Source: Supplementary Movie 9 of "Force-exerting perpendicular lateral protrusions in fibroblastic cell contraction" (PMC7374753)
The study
The authors grow fibroblast-like cells on suspended, aligned polystyrene fibres (about 250 nm in diameter, nominally 8-10 µm apart, coated with fibronectin) that imitate aligned extracellular matrix. They film the thin protrusions that cells extend sideways and study how these behave around neighbouring fibres. "Twine" is their name for a filamentous side protrusion; a "primary twine" is the first one at a site.

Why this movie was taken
It is a close-up, fast recording of a twine in the region between a cell and a neighbouring fibre. Single panel, greyscale transmitted-light (phase) imaging of living cells, with no fluorescent marker. The cell type is not stated for this movie; human mesenchymal stem cells are the only cells whose culture the methods describe. No drug treatment is mentioned. The printed clock runs from 00.0 to 30.9, in seconds according to the legend. Scale bar 10 µm. An arrow is added in some frames.

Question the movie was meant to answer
What does a twine do in the space near a neighbouring fibre, does it attach to that fibre, and if so on what time scale?

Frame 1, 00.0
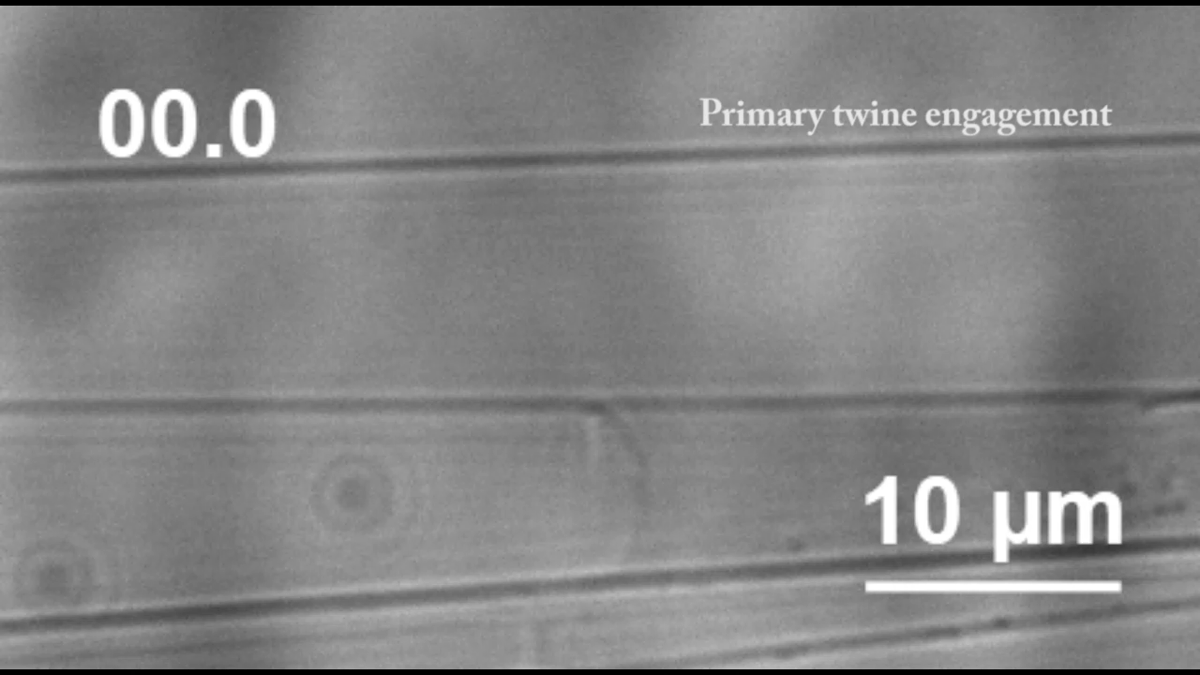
The system is a fibroblast-like cell on suspended, fibronectin-coated fibres, which leave it only thin adhesive tracks separated by open medium. Such a cell adheres along its fibres through integrins. To sense what lies sideways, it must push a protrusion into the gap without support from a flat substrate. In related protrusions, such as filopodia, bundled actin polymerising near the tip drives extension, while thermal forces, fluid drag and actin flow at the base can bend or swing the shaft. If the shaft meets fibronectin, integrins can bind and it can then bear tension. The movie asks whether a twine makes that step, and whether it takes seconds or minutes.

At clock 00.0 the cell probably fills part of the gap between the middle and lower fibres as a thin, transparent sheet. Its likely free edge is a faint arc that runs from fibre to fibre and bows roughly 1.5 µm toward the side where granules lie. Another fast recording from this study shows a suspended cell ending in the same inward-curved edge, a shape that suggests tension rather than a slack filament. A dense spot marks the corner where this edge meets the middle fibre. Beside it hangs a bright, defocused segment about 2 µm long, probably the twine, rooted near that corner. The gap of about 10 µm up to the upper fibre is still empty.

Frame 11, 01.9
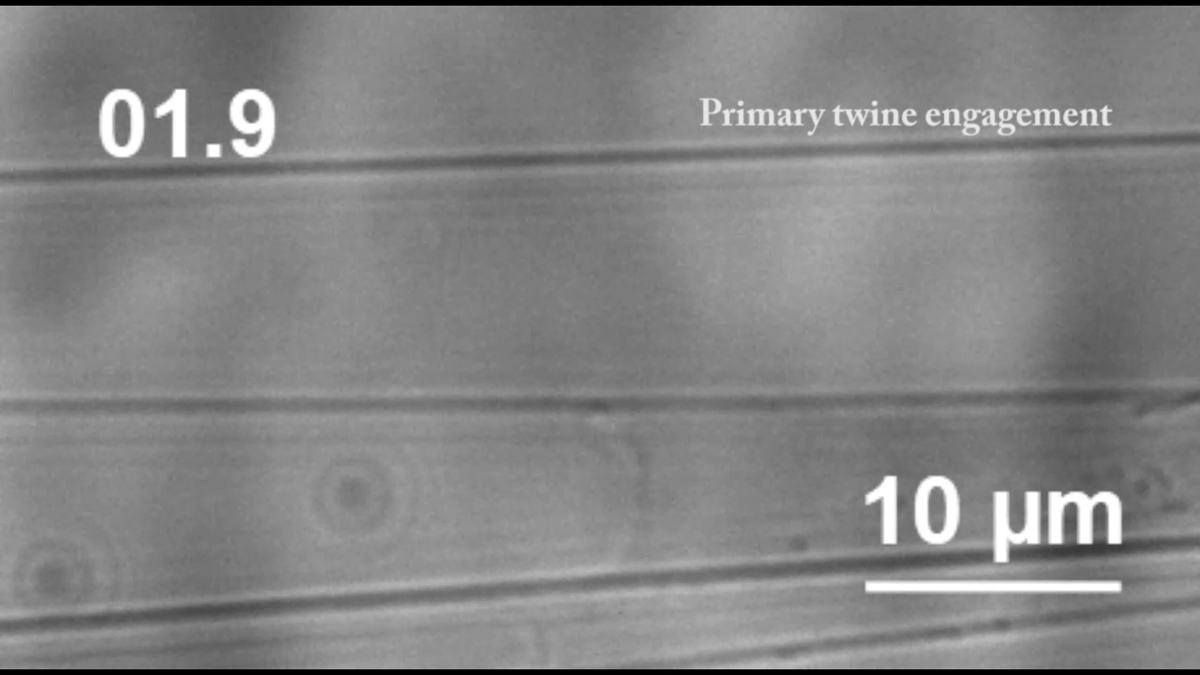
The twine is swinging about its root on a one-second scale, while the cell edge beside it holds still. The bright segment hangs almost straight down from the middle fibre at 00.0, has turned about 35-40° toward the cell edge by 00.9, and lies within about 20° of the fibre's line by 01.9, when only about 1 µm of it is visible. The arc of the cell edge moves by no more than about 0.3 µm.

Filopodia typically lengthen by only a few tenths of a micrometre or less in two seconds, so actin assembly is unlikely to explain this. Filopodial tips also rotate slowly, at about 0.1-0.5° per second in cultured cells (PMC8960877), roughly a hundred times slower than this turn. The twine is more probably a flexible shaft carried by fluid motion, thermal forces or movement at its base, and its shortening and defocus suggest that it also tilts in depth. A free end is the simplest reading, although the tip itself cannot be seen.

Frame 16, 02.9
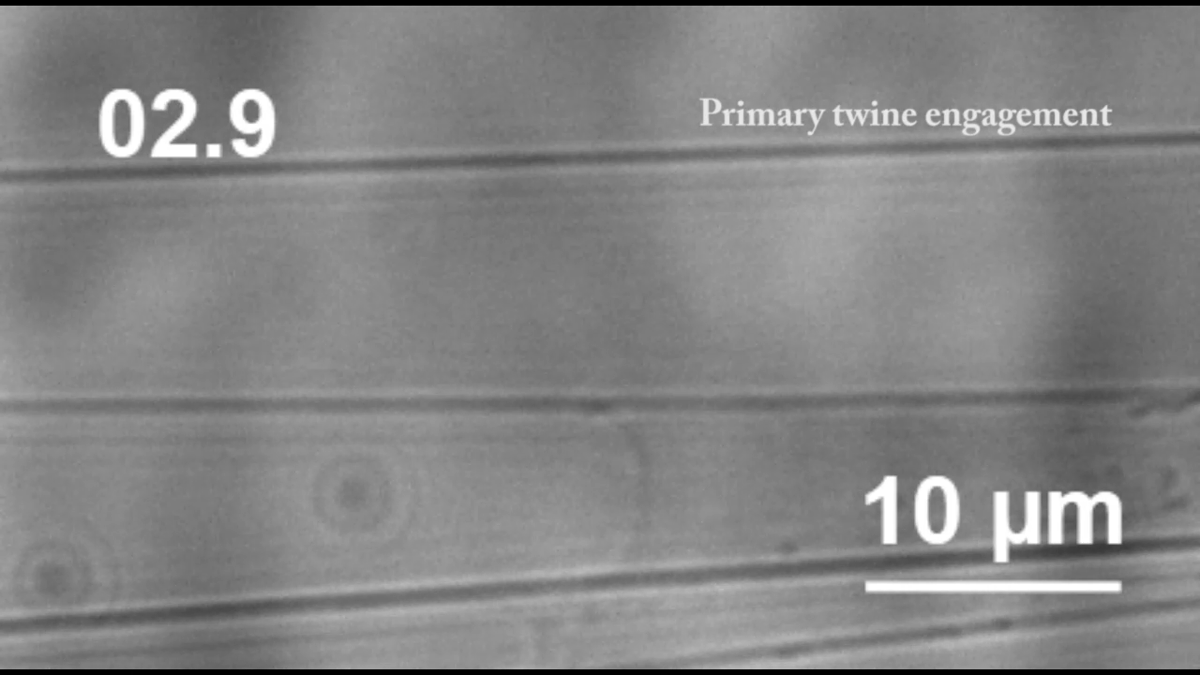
The twine has now turned almost into line with the middle fibre, continuing the swing of the previous two seconds. Its bright segment, which pointed down and toward the cell edge, is reduced to a short streak lying against the fibre about 1 µm along from the corner. The dense spot at that corner has been there from the start, so it marks the cell's own attachment or the twine's root rather than a new touch.

Nothing here shows that the twine adheres along this fibre. It may lie against it, pass above or below it, or simply be seen nearly end-on as it tilts in depth; each would shorten its visible length. If it does touch, integrins could bind fibronectin within this second, but touch and adhesion are different steps. The cell edge keeps its inward curve, as an edge held at both fibres should, so the fast motion belongs to the twine and not to the sheet it comes from.

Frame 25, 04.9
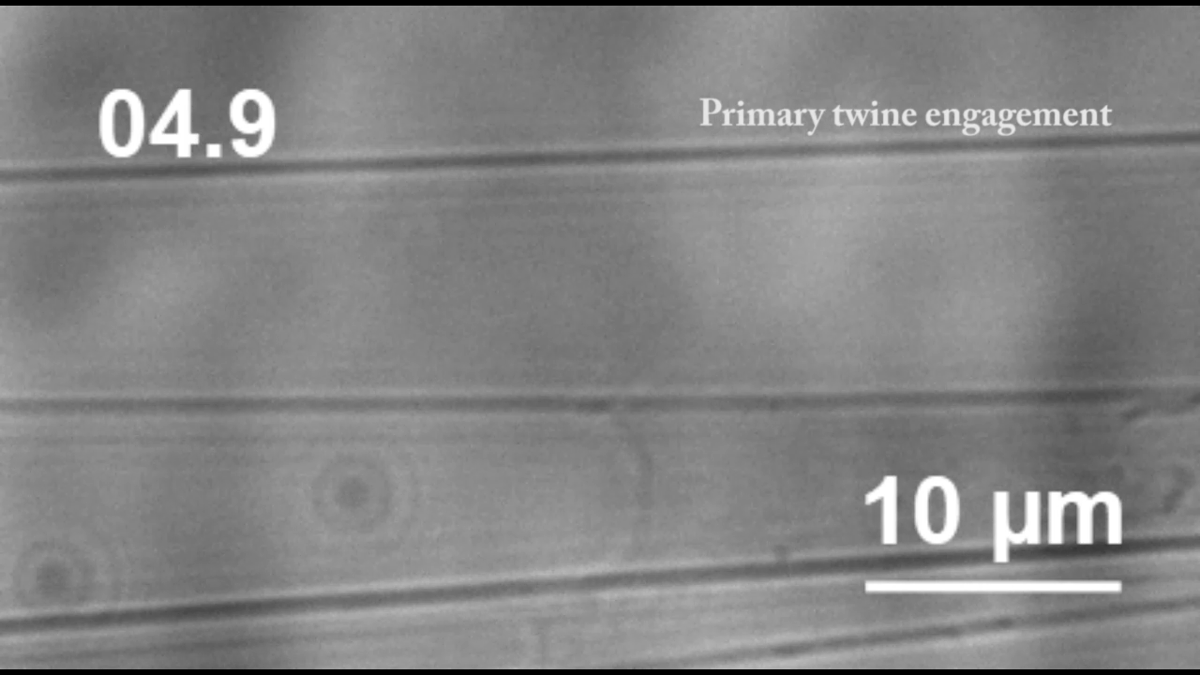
The twine has crossed the middle fibre's line and entered the upper gap, so any rest there was brief. At 03.9 it is still a short streak along the fibre; by 04.9 a broad, blurred band points obliquely upward, about 40° from the fibre and at least 2 µm long. From its hanging start this amounts to a turn of about 120° in 4.9 s, if the lower and upper segments are one shaft. The steady sense of rotation favours that, although the twine is hard to follow while it lies along the fibre.

Several micrometres of shaft appear within a second, far faster than actin-driven growth, so an existing twine is probably tilting out of the middle fibre's plane. Its blur fits a position above or below focus.

The cell edge stays curved and in place. A small spot on the lower fibre slides about 0.8 µm toward that edge, probably a granule or other cell material moving along the fibre, so the sheet is active inside while its border holds.

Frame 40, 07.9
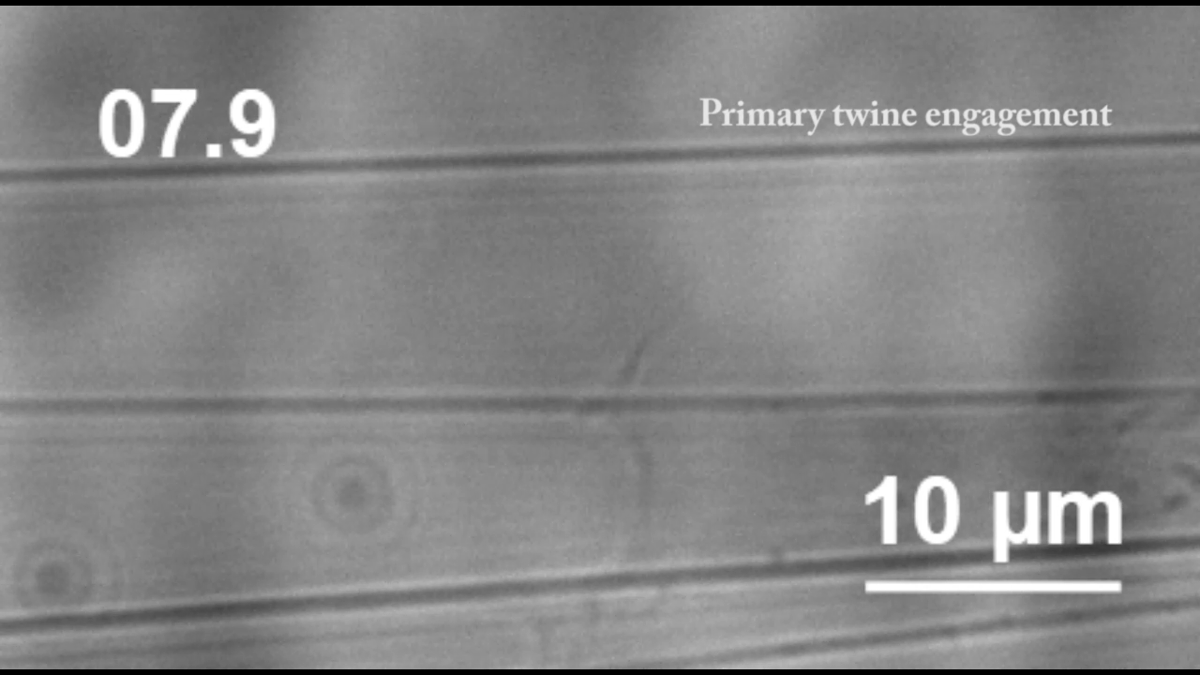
The twine now sweeps through the upper gap as a long, free shaft. At 05.9 it stands about 45° from the middle fibre and can be followed for about 6 µm; at 06.9 it is nearer 55° and similarly long; by 07.9 it has steepened to about 65°, with only the nearest 2-3 µm sharp. It turns from bright to dark between 05.9 and 06.9, as expected if it tilts through the focal plane while it swings. The length seen therefore depends on depth as much as on growth, and actin assembly need not be invoked.

The sweep runs at roughly 10° per second, slower than the earlier turn but still far above reported filopodial rotation. Its near end stays close to the corner where the cell edge meets the middle fibre, as if hinged there, although the apparent hinge drifts about 0.5 µm along the fibre. That may be a change of depth or a small shift of the root. The cell edge below is unchanged, and nothing has visibly reached the upper fibre.

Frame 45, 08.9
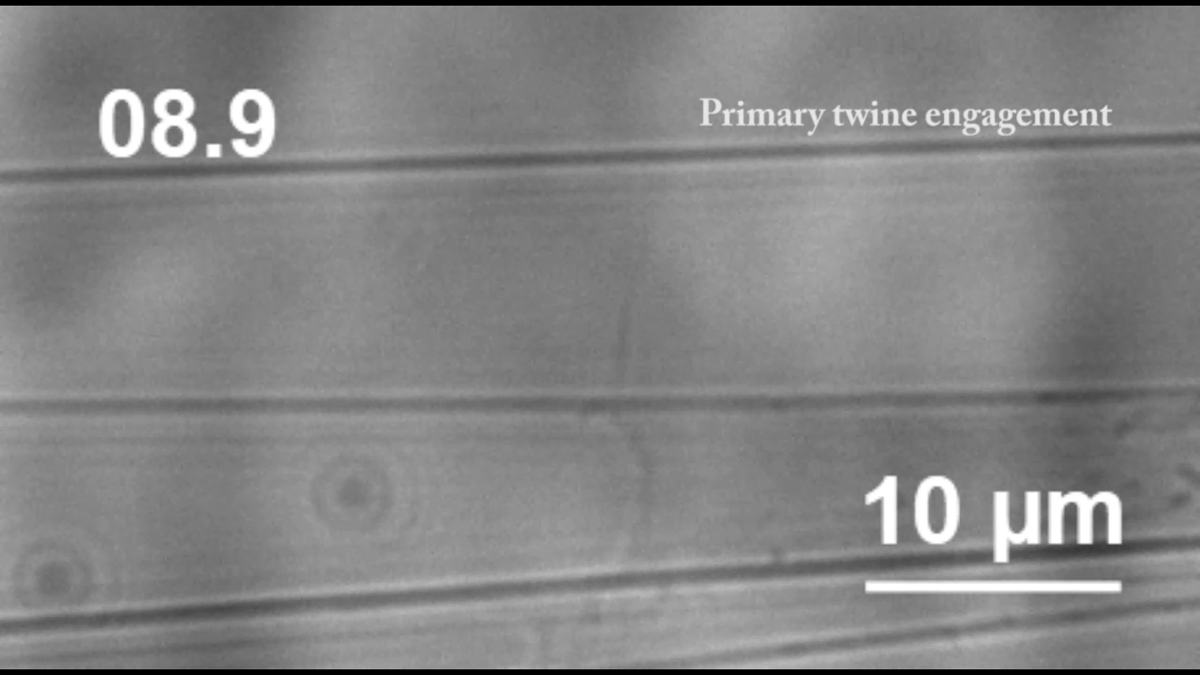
The twine keeps swinging as if hinged near the corner of the cell, turning another 20° or so from 07.9 until its near part stands almost perpendicular to the middle fibre. About 6-7 µm can now be followed faintly, although only the nearest part is sharp. A similar length was visible at 06.9, so the shaft has probably tilted back into focus rather than grown. The distal part trails, leaning back toward the cell side, as a flexible shaft would if moved from its base and dragged by the medium; a bend already built into it could look the same.

It ends, or leaves focus, about 2.5 µm short of the upper fibre, with no sign of attachment there. Its near end lies about 1 µm along the middle fibre from the corner spot, so the exact root remains uncertain. The cell edge below keeps its curve and position, so the swing is not a visible by-product of the whole sheet moving.

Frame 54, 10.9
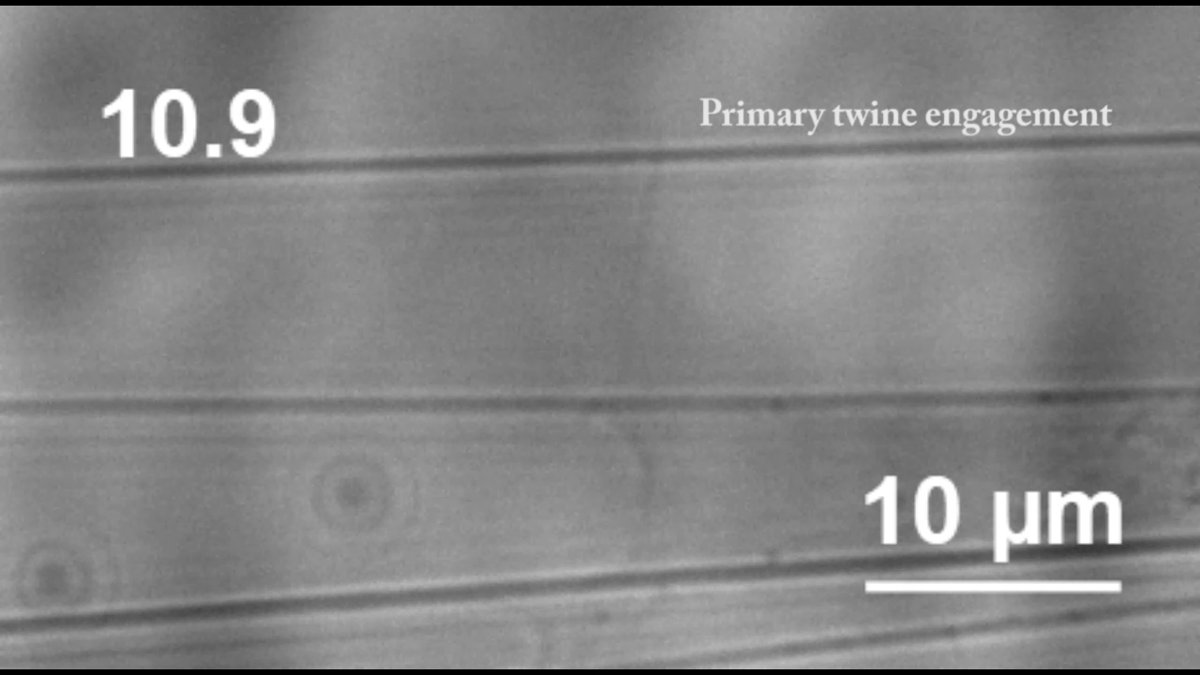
The twine now spans the upper gap but is not yet held. By 09.9 a faint, nearly perpendicular shaft reaches the line of the upper fibre and continues 1-1.5 µm beyond it, while the part near the middle fibre loses contrast. By 10.9 the shaft leans toward the cell side and crosses the upper fibre's line about 1.2 µm farther along. A bound point should not shift that far in a second, so the twine is probably passing above or below the fibre, or sliding along it without lasting adhesion.

The visible reach increases by several micrometres between 08.9 and 09.9. Actin polymerisation cannot plausibly supply that in a second; a shaft already about 11 µm long that tilts its far part toward focus fits better. The twine is thus long enough to sample the upper fibre before it attaches.

The cell edge keeps its place, and the granules behind it rearrange, consistent with an active cell body that stays put while its twine explores.

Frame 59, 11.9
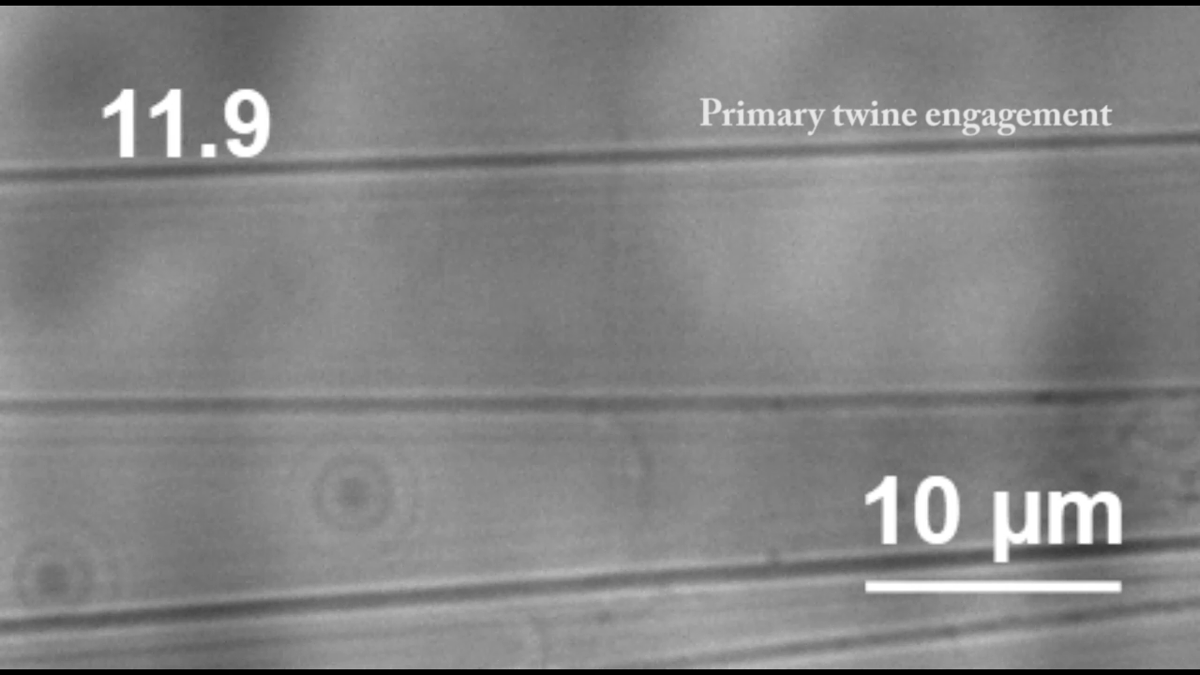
The twine swings back along the upper fibre in this second, still crossing it. The crossing point has moved about 1.5 µm away from the cell side since 10.9, and the shaft again stands nearly perpendicular to the fibre, with about 1 µm continuing beyond. Two successive shifts of more than a micrometre, in opposite directions, show that the far part was free, or at most sliding, until somewhere within this interval. One position alone cannot show whether it has now been caught.

This back-and-forth over the same stretch of fibre is useful for capture: each pass gives integrins on the shaft another chance to meet fibronectin. Fluid motion, thermal bending or activity at the base could all drive it.

The cell edge below remains curved and stationary, so there is no sign that the cell body advanced or retracted to move the twine.

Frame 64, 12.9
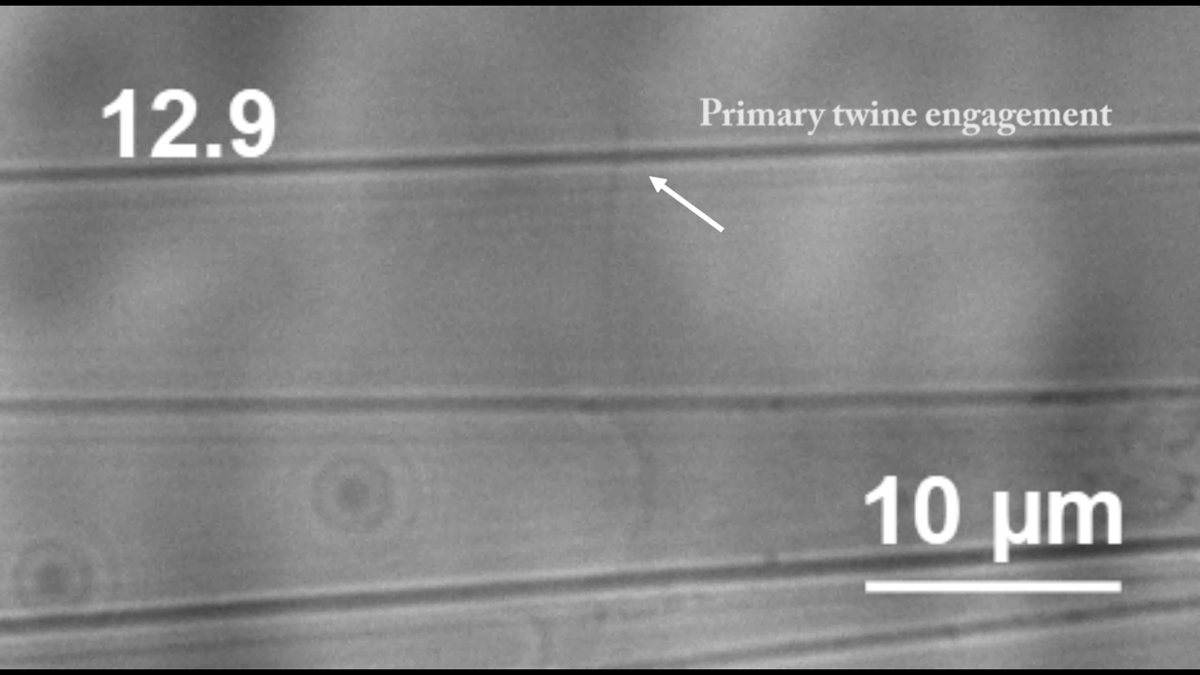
The twine has probably attached to the upper fibre. Its crossing point stays within about 0.1 µm of its 11.9 position, whereas in each of the two preceding seconds it moved by more than a micrometre. The authors' arrow marks this site and first appears while the clock still reads 11.9, so they place engagement there. The twine therefore passes from free sweeping to a fixed crossing within about 1-2 s.

The shaft runs nearly perpendicular from the upper fibre, with a piece of 1-1.5 µm continuing beyond it, so the side of the shaft rather than its very tip seems to be held. Integrins are fast enough for this: fibroblast integrins bind fibronectin in contacts of about 0.1 s and strengthen over the next seconds to minutes (PMC5290147). The movie does not report them, and non-specific sticking could stop the sweep too.

The upper fibre is not visibly deflected and the cell edge keeps its curve, so capture comes without detectable pulling.

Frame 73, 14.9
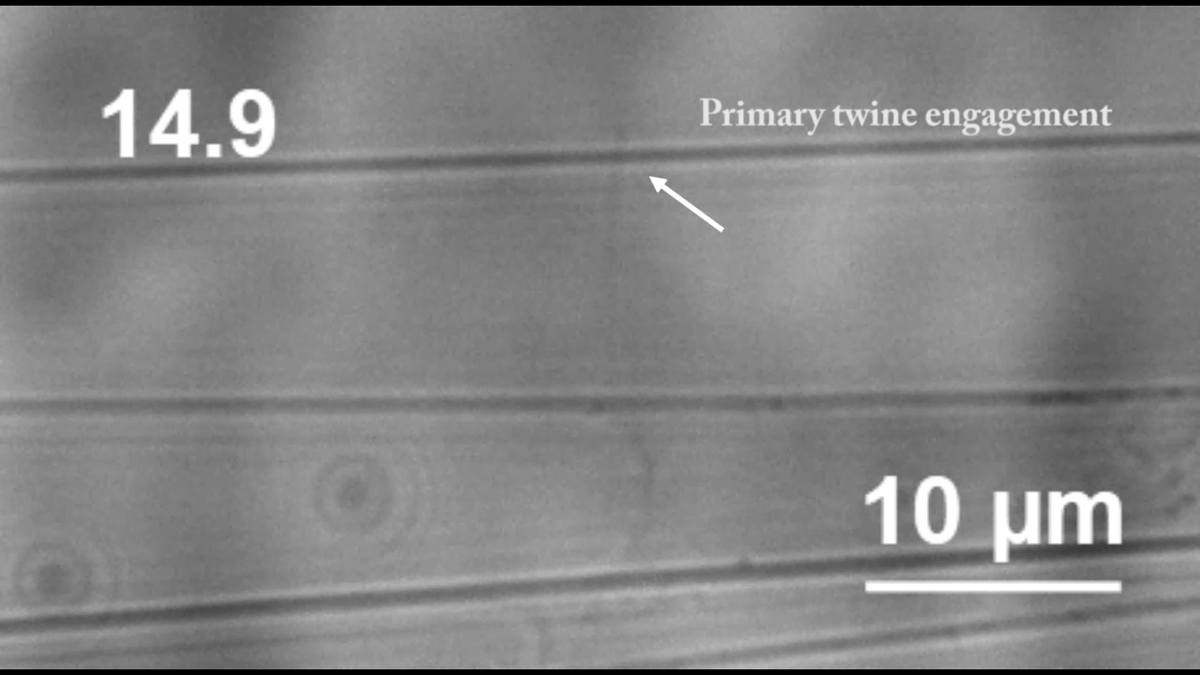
The twine keeps its crossing on the upper fibre for these two seconds, which favours engagement over a passing touch. The crossing and the short piece beyond it stay within about 0.1 µm, whereas the free shaft earlier moved more than a micrometre in one second. Integrin-fibronectin bonds could hold it there, though weak non-specific sticking would look the same. The shaft fades toward the middle fibre, so its path back to the root is partly inferred.

The cell edge beside the lower fibre looks darker at 14.9 but lies in the same place, with its inward curve intact, so the change is one of contrast rather than shape. No fibre is visibly deflected, and holding has not become measurable pulling. A small spot on the lower fibre moves about 1 µm toward the cell edge. It lies on the granular, cell side of that edge, so it is probably a granule or other cell material moving along the fibre; nothing links it to the twine.

